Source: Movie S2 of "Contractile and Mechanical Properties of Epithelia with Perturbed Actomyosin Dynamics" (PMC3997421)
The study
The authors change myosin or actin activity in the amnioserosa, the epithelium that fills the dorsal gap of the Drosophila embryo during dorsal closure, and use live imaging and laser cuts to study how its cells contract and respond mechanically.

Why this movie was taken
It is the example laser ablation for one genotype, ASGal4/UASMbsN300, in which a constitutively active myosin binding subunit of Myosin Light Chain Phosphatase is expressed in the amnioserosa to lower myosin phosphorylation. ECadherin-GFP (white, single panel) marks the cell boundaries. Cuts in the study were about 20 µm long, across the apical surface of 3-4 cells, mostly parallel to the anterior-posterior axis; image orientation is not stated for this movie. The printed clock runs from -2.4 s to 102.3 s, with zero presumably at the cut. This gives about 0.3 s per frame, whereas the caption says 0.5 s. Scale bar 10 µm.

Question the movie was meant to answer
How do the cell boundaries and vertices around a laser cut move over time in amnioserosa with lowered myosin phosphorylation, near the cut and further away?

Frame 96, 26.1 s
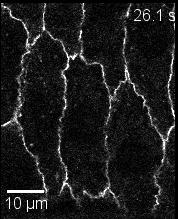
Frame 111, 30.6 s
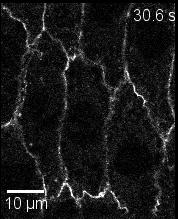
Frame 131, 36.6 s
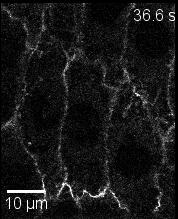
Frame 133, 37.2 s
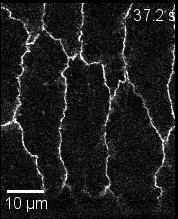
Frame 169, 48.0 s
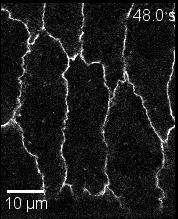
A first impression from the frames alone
A short uncut junction shrinks by nearly half and collapses into a hazy triangular patch. Seen: by eye in the close-ups this junction is about 4.5 µm long before the cut, about 3-3.5 µm by 15-42 s and about 2.5 µm at the end. From about 78 s the single zigzag line becomes a small triangle of diffuse E-cadherin with two faint tracks, while adjoining junctions stay sharp. Inference: membrane may be folding faster than it is removed, or the junction may be approaching neighbour exchange, which would bring the left neighbour into contact with the cell above and to the right. Local slope of the wall could also produce the patch. The notes do not describe this junction.

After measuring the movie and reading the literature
A short cell border shortens and turns hazy
In one fly embryo with weakened myosin, one short intact border about 20 µm from a laser cut lost about a third of its length over 100 s and its adhesion-protein line turned into a small hazy patch, but whether the border folded or merely tilted cannot be told from this movie.

This is one junction in one embryo. It joins the upper end of the central cell to the narrow cell above, roughly 23 µm from the cut. The distance between its end vertices falls from 4.4 µm to about 3.6 µm by 15 s, holds until about 55 s, then falls to 2.8 µm and ends near 3.1 µm. A separate segmentation gives a 37% loss. The first reader's 'nearly half' is somewhat high, and the shortening is stepwise. The right vertex moves about 1.6 µm towards a nearly stationary left one, so the foot of the narrow cell pinches in while that cell's visible area ends where it began.

The hazy patch is also there. After about 82-87 s the line broadens and averaged frames show two tracks. Among nine borders measured in this movie it broadened most, by 29%. Seven, including the two other short uncut borders, hardly changed; the far-right border also broadened, by 22%, though it stayed thin.

What the patch is remains open. Folding of a slack, zigzag border as its ends approach is the simplest reading, and signal below the junction exceeds that in any focus excursion. Yet when focus drops at about 27-36 s, a second track appears above this same junction, so the wall slopes and some of the late triangle may be deeper wall. An argument that E-cadherin was retained did not hold up: the loss ranges from 7% to 45% depending on the reference, with early saturation and a shrinking box biasing it in opposite directions. I put folding at about 50% and tilt at 40%.

Neighbour exchange is not supported: shortening stops, no four-way vertex forms, and a large published data set finds none in this tissue except at ingression.

Nothing ties the event to the cut or to low myosin. The eight pre-cut frames already slope downward, no uncut MbsN300 movie exists, and by eye similar folds or hazy patches occur in two of three other ablation movies, including wild type, where one patch predates the cut.

The source paper measures vertex recoil over about 20 s; its ablation figures, including S3 to S5, do not treat this junction. Ruffling of amnioserosa junctions whose ends approach faster than membrane is removed is already known (PMC6291457). The finding is a modest, real event of a known kind. Z-stacks with a membrane marker, in cut and uncut MbsN300 embryos, would decide it.

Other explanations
1) Wall tilt or a local change of focal height makes the patch: about 40%. FOR: at frames 97-126 a focus drop reveals a faint second track above this same junction, with signal there rising to 0.45, so the wall does slope. AGAINST: nearby borders keep their width late and the signal below the junction exceeds any focus excursion. Tilt alone does not readily explain the sideways move of the right vertex, but could explain part of the apparent shortening.
2) Approach to neighbour exchange: about 4%. The chord stops near 3 µm with a slight rebound, no four-way vertex forms, and PMC10775355 finds no exchanges in the amnioserosa except at ingression.
3) Bleaching, noise or spliced frames: under 2% for the shortening; two methods agree and no frames are duplicated.
4) On cause: shortening already under way before the cut, as ordinary shape fluctuation. Not excluded; about even odds.

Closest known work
Nearest, opened: PMC6291457 (Dev Cell 2018). In amnioserosa, when vertices approach faster than junction is removed, junctions ruffle (Rab5DN; cells released from stretch), and removal then speeds up. Same: tissue, E-cadherin label, slack junctions. Different: no wound response of this kind, longer times, and its MbsN300 case reports junction gaps (Fig S4E, from text). Left as new: only that one junction in a wounded MbsN300 embryo may do this within 90 s.
PMC10775355 (opened, 26): no vanishing junctions except at ingression; bears against neighbour exchange.
PMC12402285 (opened, 28): MbsN300 amnioserosa later mislocalises myosin to junctions and vertices, a possible driver; no comparable patch in the passages read.
PMC9209458 (abstract only, 32): Pak3 loss gives abnormal protrusions and less E-cadherin at shortening junctions; different system.

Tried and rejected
E-cadherin conservation as evidence for folding: withdrawn, since it depends on the reference (-7 to -45%). Whole-field defocus as cause of the patch: rejected, most borders keep their width late. Steady collapse to a four-way vertex: rejected by plateau and rebound. Whole-cell contraction of the narrow cell: not supported. The side-to-line metric missed the visible ctMLCK tuft, so its negatives are not used. Path tracing failed briefly near 60 s, during the strongest focus loss. Some watershed junctions in S1 are mislabelled (large jumps), so only the general range is used.

